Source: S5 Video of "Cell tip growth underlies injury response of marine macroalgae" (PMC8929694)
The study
The authors cut the thalli of many red, brown and green seaweeds, follow what happens at the cut, and film four species live at the level of cells and nuclei.

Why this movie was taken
It is the live-imaging record for the green alga Codium fragile. Medullary filaments, which are tubular and multinucleate, were isolated, grown in the laboratory for at least 2 weeks, severed, stained with Hoechst 33342 and placed in a 15 µm high microfluidic device. Left panel: Hoechst by spinning-disc confocal (405 nm laser, single focal plane), which labels DNA and also the cell wall. Right panel: transmitted light of the same field, in which plastids are visible. The cut site is on the right of the filament, at a strong, linear Hoechst signal. The printed clock runs from 900 to 2800 min, about 10 min per frame; the paper does not say exactly what its zero is, presumably near severing. Scale bar 50 µm.

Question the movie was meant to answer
What do the filament, its nuclei, its plastids and its cell wall do near the cut site in the hours and days after severing, if anything?

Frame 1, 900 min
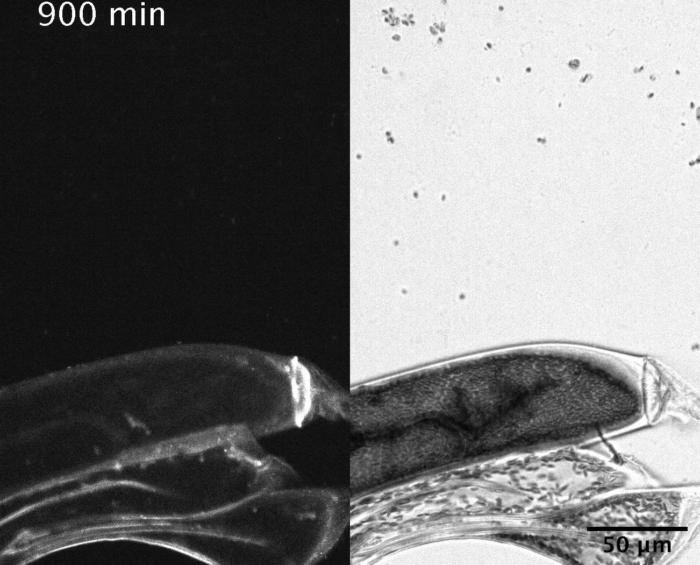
Each Codium filament is a siphon: a single tubular cell without regular cross-walls, whose nuclei and plastids share one continuous cytoplasm, normally a thin layer around a large central vacuole. Severing it therefore threatens the whole compartment. In other siphonous algae, contraction of the cytoplasm and a rapidly gelling plug stop the leak within seconds to minutes, and new membrane and wall follow over hours. The movie asks what comes after that emergency: does the sealed end stay inert, rebuild wall, reorganise its organelles or resume growth?

At 900 min the main filament already appears sealed. A strong Hoechst band spans the tube at the cut, more likely wall or plug material than DNA, given its continuous, linear form. Beyond it hangs a pale, tapering remnant, probably empty wall. Behind it, densely packed plastids end in a smooth, rounded front, separated from the band and the adjoining side wall by a plastid-poor space. The protoplast has probably drawn back there, although clear cytoplasm could look similar. Darker folds suggest unevenly layered plastids. Individual nuclei cannot be identified confidently in this focal plane. The filaments below hold sparse, scattered plastids, so they have probably lost much of their content, a useful contrast with the retained cytoplasm above.

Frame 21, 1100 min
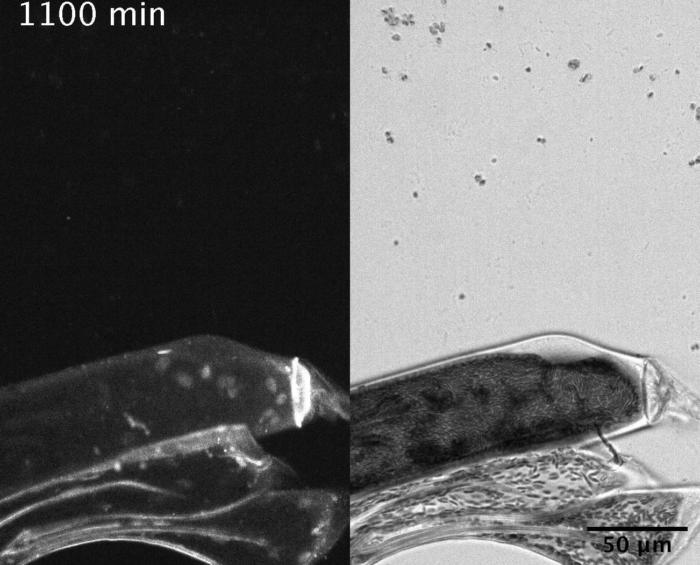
The severed filament is beginning to reshape its side wall just behind the seal, probably to start a new growing tip. The wall keeps a smooth arch until about 1000 min, then rises into a low, local bulge by 1070-1100 min. Plastids withdraw beneath it, leaving a clear pocket with an indented margin. A bulge implies turgor acting on locally loosened wall, so this pocket is more likely clear cytoplasm than the protoplast retraction I suggested earlier. Organelle-poor caps also mark growth sites in many other tip-growing cells, though passive swelling remains possible.

Plastid-dense patches rearrange throughout, so the cytoplasm remains mobile. From about 1030 min, discrete oval Hoechst bodies, very probably nuclei, become distinct below the bulge and beside the seal. They may be gathering there, but dye uptake or movement into the focal plane could also reveal them. The seal stays in place and holds. Neighbouring depleted filaments show no comparable bulge.

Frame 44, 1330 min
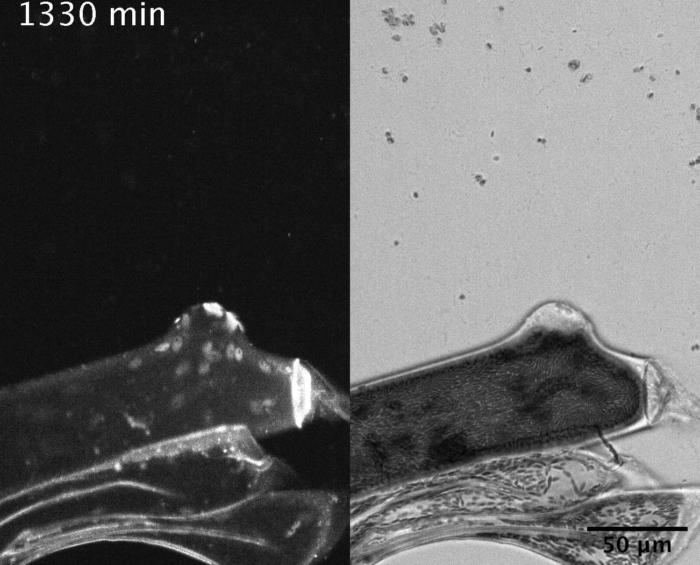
The severed filament has turned its broad swelling into a distinct side branch, so growth is resuming through a new lateral tip rather than through the seal. The bulge becomes a narrow dome with a neck, and its apex advances about 15 µm in 230 min, slowing around 1220-1250 min. Expansion limited to one patch while the shoulders hold their shape argues against passive swelling and points to turgor acting on locally softened wall.

By 1180 min a bright Hoechst patch appears at the apex, and more follow across the dome. They lie flush with the surface and are irregular, so they are probably wall being newly deposited or opened to dye, not nuclei.

Oval nuclei, some with dark centres that are probably nucleoli, become more numerous beneath the dome, strengthening the case for gathering, although a single focal plane cannot exclude movement in depth. Plastids reverse their earlier withdrawal: their indented margin turns convex and pushes into the dome's base by 1330 min, leaving a grainy, plastid-free cap, probably cytoplasm supplying wall material.

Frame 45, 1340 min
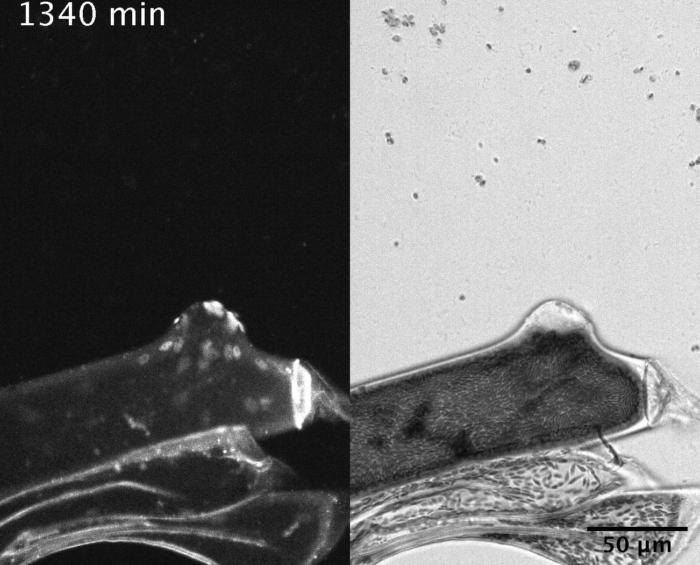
The side branch is still growing slowly, with little new in this single 10 min step. Its apex advances by about 1 µm, near the limit of what can be measured here but in line with its earlier average pace. The Hoechst-bright patches stay at the dome surface and the seal holds, as expected if these patches are wall material rather than mobile nuclei.

The cytoplasm moves much faster than the wall. Dense plastid patches along the trunk regroup over 10 µm or more, while the plastid front at the dome's base hardly moves and the clear cap persists. This contrast suggests that something excludes plastids from the tip, probably cytoskeletal organisation. Most nuclei stay clustered beneath the dome; one on the flank away from the cut appears to shift a few micrometres toward it, weak support for recruitment.

Plastids in the depleted filament alongside also look rearranged, so it may not be inert, though passive drift or a focus change could explain this.

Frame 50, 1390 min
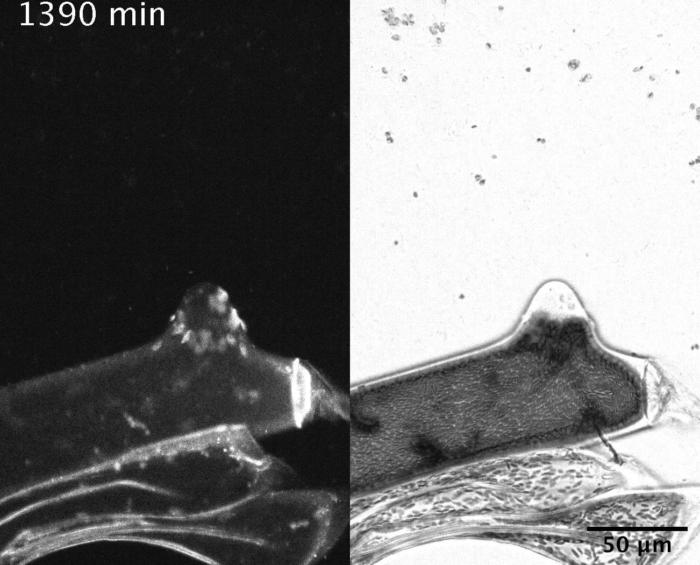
The side branch has shifted from slow bulging to faster tip growth. Its apex advances about 10 µm in 50 min, roughly three times its earlier average pace, with most of the gain after 1350 min. The dome narrows into a blunt cone while its shoulders and the seal barely move, so turgor is probably stretching soft wall concentrated at the tip.

The Hoechst-bright patches fall behind the advancing apex: those on the flanks stay near their positions, leaving a dim tip. This weakens my suggestion that they mark newly deposited wall. They may instead be fragments or thickenings of older wall left behind as fresh wall forms ahead, although the patch near the tip overlies small inclusions and could be internal.

Nuclei gather more tightly around the branch's base, further supporting recruitment. A dense plastid strand turns from the trunk toward the branch, and the plastid front advances about 6 µm. It still lags the apex, so the clear cap lengthens, consistent with continued exclusion of plastids from the tip.

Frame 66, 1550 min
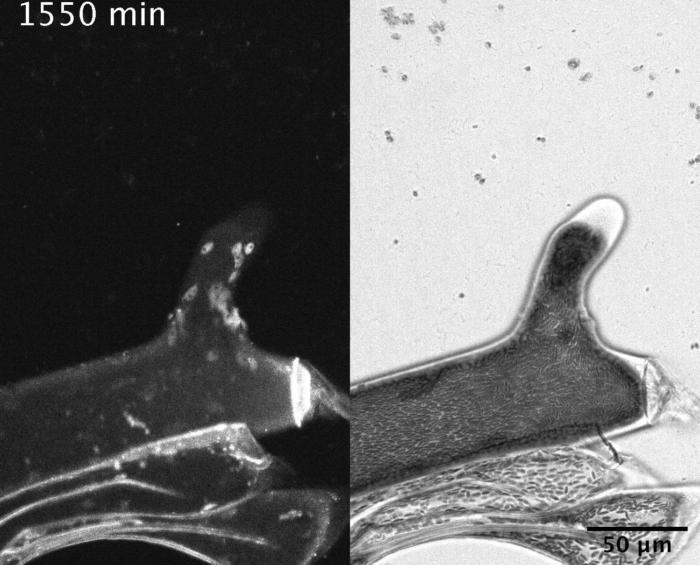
The side branch is now a true tip-growing siphon that takes nuclei and plastids with it. It advances about 50 µm in 160 min, speeding from about 0.2 µm/min at first to roughly 0.4 after 1500 min. Its neck and the seal hold their positions, so new wall is added mainly near the apex. The tip leans toward the cut side from about 1460 min and turns harder after 1500 min, meaning expansion has become lopsided; the cue is unknown.

The Hoechst patch that once capped the dome is left behind with the flank patches. From about 1430 min it lies within the outline of the new neck and stays put while nuclei pass it, so it is probably older wall, or material stuck to it, on a face of the tube rather than a nucleus.

Oval nuclei crowd around this patch by 1450 min, then move on; by 1550 min several, some with dark centres, lie well inside the branch, clear evidence of migration into it. During 1420-1500 min they occupy a paler cleft between two dense plastid columns, perhaps a cytoskeletal transport lane. The columns later merge.

The plastid front now keeps pace with the apex, so the clear cap stays near 20 µm instead of lengthening as before, suggesting an actively maintained zone.

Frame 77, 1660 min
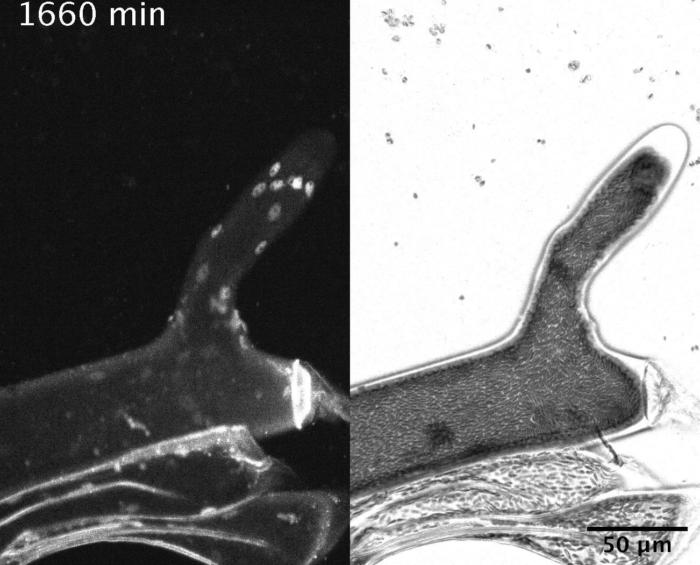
The severed filament has settled into steady tip growth, building a new siphon and filling it with organelles as it goes. The branch lengthens by about 50 µm in 110 min, holding near 0.45 µm/min without a pause. The earlier turn remains as a fixed kink in the wall while the tip runs straight on from it, as expected if soft wall is confined to the apex and older wall has stiffened.

A leading group of about five nuclei advances with the tip, the foremost staying about 30 µm behind it and the rest within roughly another 15 µm, while others lag and become spaced along the shank. More nuclei rise from the trunk through the neck, and the base cluster thins around the immobile Hoechst patch there, so migration probably accounts for most of the rise in branch nuclei; I see no clear mitosis. Cytoskeletal transport could hold the leaders in place, but bulk cytoplasmic inflow could also carry them.

The compact plastid mass loosens into a more even lining, and the clear cap stays at 15-20 µm. The trunk remains plastid-rich, probably resupplied from farther back. The seal is unchanged.

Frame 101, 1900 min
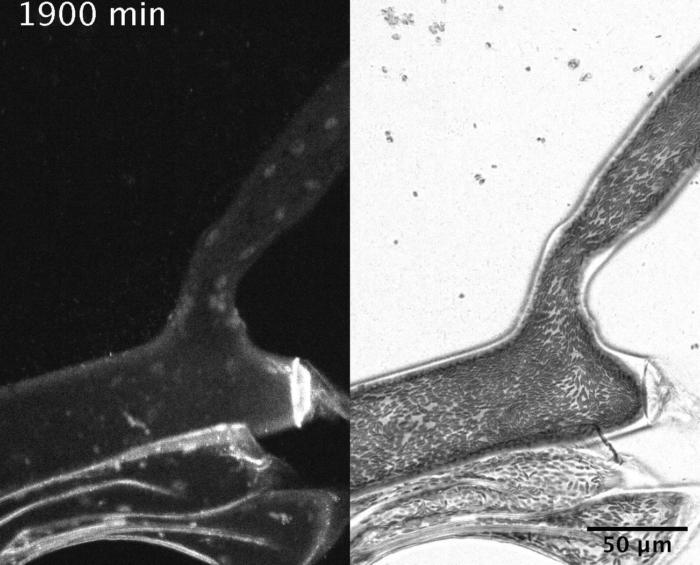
The branch keeps extending at about its earlier pace until its tip reaches the edge of the field around 1690-1700 min, so its later growth can't be measured. Its kink and neck stay fixed, confirming that the older wall has stiffened. The leading nuclei travel on until they leave the field by about 1800 min, and more nuclei stream from the trunk through the neck behind them.

Around 1800-1860 min this outward convoy stalls. Nuclei still in view slow or stop, and by 1900 min some have drifted back toward the trunk, one by more than 10 µm. This halt could mean that cytoplasmic inflow, or growth beyond the field, has slowed, though neither is visible. Nuclei also look dimmer by 1900 min, perhaps from bleaching, dye dilution or a move out of focus.

The plastid lining opens as well. Small gaps show at the branch base by 1710 min, then spread through the kink, branch and trunk from about 1820 min. Plastids are probably being shared over a growing surface faster than they are replaced, although light-driven clustering could also open gaps. In the branch the gaps run lengthwise, consistent with transport along its axis.

By 1900 min plastids have also drawn away from the inner wall of the bend, leaving a clear pocket. It resembles the one before the first bulge, but could be local retraction, and the wall has not moved.

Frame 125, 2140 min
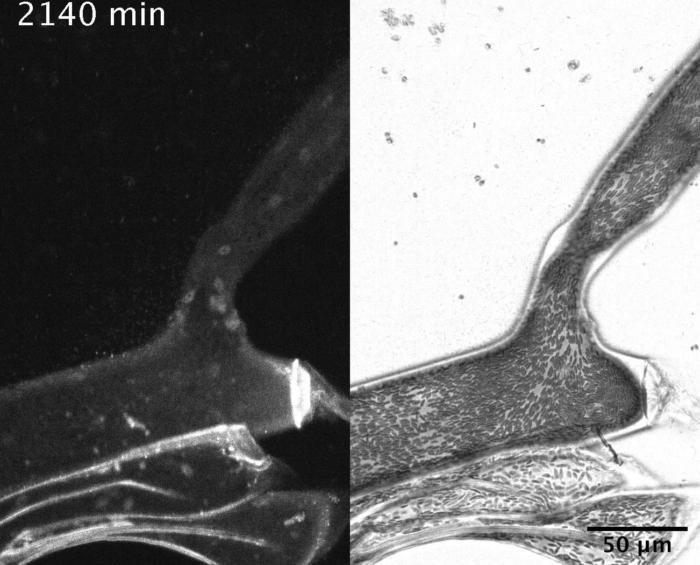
The filament has moved from building the visible branch to maintaining it: the walls and seal hold their shape while the cytoplasm inside keeps moving. The plastid gaps noted at 1900 min close at the branch base by about 1960 min while widening in the trunk, then reopen and are widest at the branch base around 2100 min. By 2140 min they have drawn out into streaks converging on the neck. This corrects my earlier suggestion of steady thinning: plastids are probably redistributed in waves along cytoskeletal tracks, although changing light could also drive clustering.

The stalled nuclei resume outward travel. Most of those in the branch move away from the trunk together between about 1980 and 2100 min, at roughly 0.1-0.3 µm/min, and new ones come up through the neck. Their shared direction fits a bulk movement of cytoplasm, or tracks running one way, better than independent wandering. Several show dark centres, probably nucleoli. The brightest body at the neck, by contrast, never moves and is the Hoechst patch left from the early dome, not a nucleus.

The clear pocket inside the bend shrinks without a bulge, while one opens at the outer kink, so these are probably local plastid retractions rather than new growth sites. Plastids in the neighbouring filaments also keep regrouping, strengthening the case that these retain living cytoplasm.

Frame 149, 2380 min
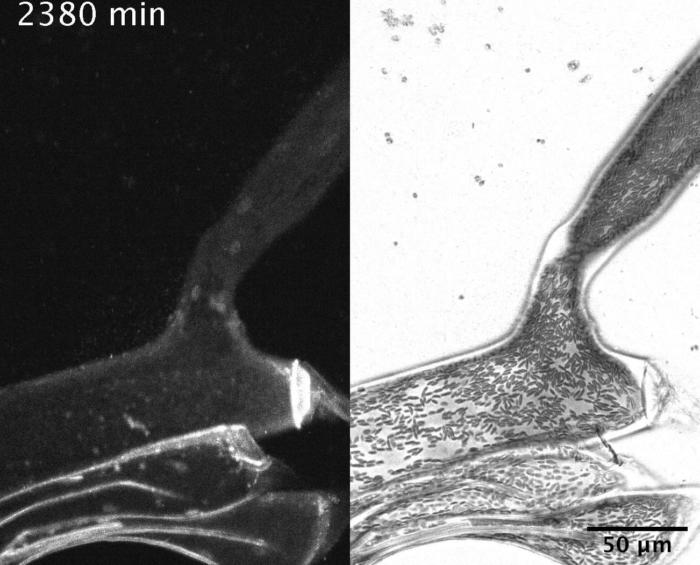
The trunk is now giving up much of its plastid lining while the branch holds a dense one, so the severed filament is probably exporting plastids into its new growth. Thinning starts in the trunk away from the cut by 2220 min and spreads toward the cut. The packed mass behind the seal breaks up between 2260 and 2300 min, opening a large gap, and by 2380 min scattered plastids have partly refilled it. Beyond the kink, gaps largely close. This revives my 1900 min idea of incomplete resupply: plastid waves continue, but the visible trunk ends with a net loss. Storage farther back or spreading onto the unseen wall face could contribute.

Plastids lie mostly lengthwise at 2300 min but more randomly by 2380 min, perhaps as directed transport weakens. Around the kink, the clear pocket widens and the plastid column narrows, without a new Hoechst band to suggest a cross-wall.

The nuclei do not share in this export. Most in view turn back toward the trunk from about 2140 min by 10-20 µm, some edge outward again around 2300 min, and one then descends from below the kink to the neck by 2380 min. Nuclei and plastids are therefore probably not simply carried together. Fewer nuclei stay distinct, though bleaching or focus may hide others. The fixed patch at the neck, the walls and the seal hold.

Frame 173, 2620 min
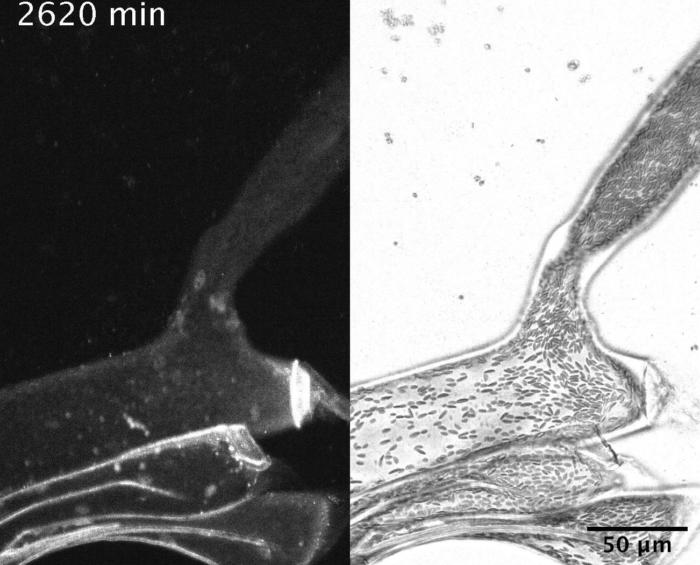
The severed filament keeps redistributing its plastids, and the visible trunk ends with fewer than before. First, plastids leave the trunk away from the cut and pack behind the seal and at the branch base, most densely around 2460-2500 min. That pile then loosens, briefly restocking the trunk around 2510-2550 min, and by 2620 min the trunk, seal region and neck hold a sparse, fairly even lining, while the branch beyond the kink stays dense. This fits continued export into the branch, though the brief return and the detour toward the dead end show that traffic isn't one-way. Aligned, streaming plastids reappear in this wave, so my 2380 min suggestion of weakening transport looks wrong.

At 2500-2520 min the branch's plastid mass nearly separates from the neck at the kink, leaving a thin pale strand, then broadens again. With no Hoechst band there, this was probably transient retraction, not partitioning.

Nuclei continue to come back toward the trunk. One returns from the kink to the neck at about 2400-2450 min; another can be followed over some 30 µm from just beyond the kink to the neck between 2480 and 2620 min, at about 0.2 µm/min. Movement through the neck is thus clearly two-way. The brightest body there remains the immobile patch. The walls and seal hold.

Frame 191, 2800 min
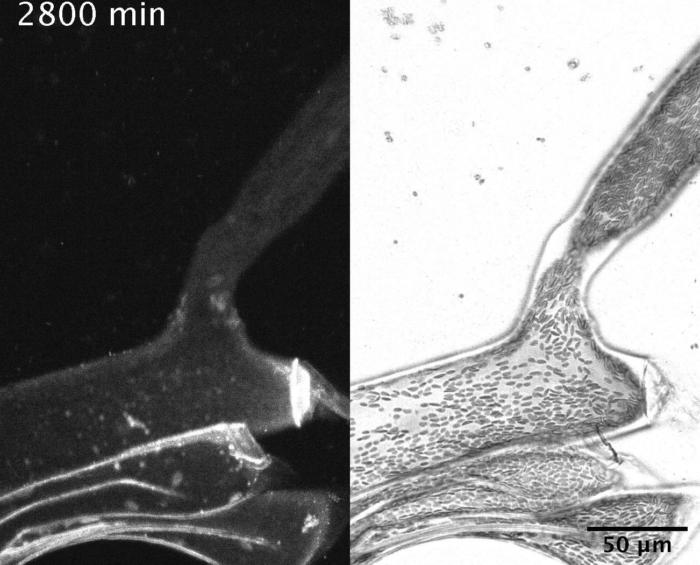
The severed filament sends another plastid wave to its sealed end, then partly restocks the trunk. Plastids pack behind the seal by 2680 min as the upper neck thins. The pile loosens from 2710 min, the neck is sparsest near 2740 min, and it then refills. By 2800 min the trunk holds a denser, mostly lengthwise lining than at 2620 min. This weakens my case for continued net export: plastids probably shuttle along cytoskeletal tracks, with return from the pile or inflow from farther back. Similar piles near 2460-2500 min hint at recurrence, but don't establish a rhythm.

The branch stays plastid-rich and joined to the trunk by a narrow strand. Only an occasional faint nucleus is distinct near the neck, beside the immobile Hoechst patch. Wall and seal hold, so visible regrowth came from the side wall, not the seal.

The neighbouring filaments are alive too: two nuclei in one advance tens of micrometres toward its closed end, and plastids pack closely there. In another, an irregular Hoechst clump that has wandered within the end of the tube since 900 min separates from its end wall around 2660 min. Because it moves, it is probably internal material rather than wall. None of these ends bulges.

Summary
A Codium filament is one tubular, multinucleate cell, so after severing it must close the leak and can then use turgor, its wall and its mobile cytoplasm to regrow. By 900 min a Hoechst-bright seal already closed the cut. The side wall about 50 µm behind it bulged by 1070-1100 min and became a distinct dome by 1330 min, while nuclei probably gathered beneath. Growth quickened after 1350 min and reached about 0.45 µm/min by 1550-1660 min. The shank and kink stayed fixed, and Hoechst patches from the early dome were left at the neck, so expansion was concentrated near the tip. Nuclei entered the branch, and plastids followed behind a clear cap 15-20 µm long. The tip reached the edge of the field around 1690-1700 min. After about 1800 min the outward stream of nuclei stalled and gave way to back-and-forth movement, with some returning to the neck. From about 1820 min plastids redistributed repeatedly between trunk, sealed end and branch. By 2800 min the trunk and neck held far fewer plastids than at 1660 min, while the visible branch remained dense, consistent with some net export, though inflow from farther back is unseen.

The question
The movie answers partly. The severed filament regrows from its side wall, not through its seal: compare 900, 1340 and 1660 min. The seal persists to 2800 min, but its formation precedes the recording and its composition is unknown. Nuclei clearly migrate into the branch (1550-1660 min), and later also back out of it (2480-2620 min). Their earlier gathering is likely, but a single focal plane cannot exclude movement in depth, and later fading may be bleaching. Plastids first withdraw from the growth site, then fill the branch and shuttle (1100, 1660, 2140, 2800 min). The side wall softens locally and extends, as its shape implies. Neighbouring filaments with closed ends stay alive but do not branch in view. With one regrowing filament and no uncut control, injury cannot be shown to trigger this.

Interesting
1. About five nuclei travel as a group roughly 30-45 µm behind the tip around 1660 min. After 1800 min, nuclei in the branch stall, move outward together at about 1980-2100 min, then largely turn back. The cytoskeleton may position them, or bulk flow of cytoplasm may carry them. The shared movement is clear; the mechanism is a guess. Three-dimensional tracking with actin or microtubule inhibitors would test it.

2. Plastids pile up behind the seal near 2460-2500 and 2680 min, then disperse. This could be recurrent traffic turning back at a dead end, or a response to light or a daily rhythm. The piles are clear, their periodicity is not. Longer filming under constant and shifted light, with uncut filaments, would help.

3. The plastid column narrows at the kink, nearly parting at 2500-2520 min and still thin at 2800 min. It could precede a plug separating branch from trunk, but no Hoechst band appears and a nucleus passes from the kink to the neck afterwards, so this is speculative; local retraction is likelier. Wall-specific staining over days, with photobleaching of a cytoplasmic dye, would test continuity.

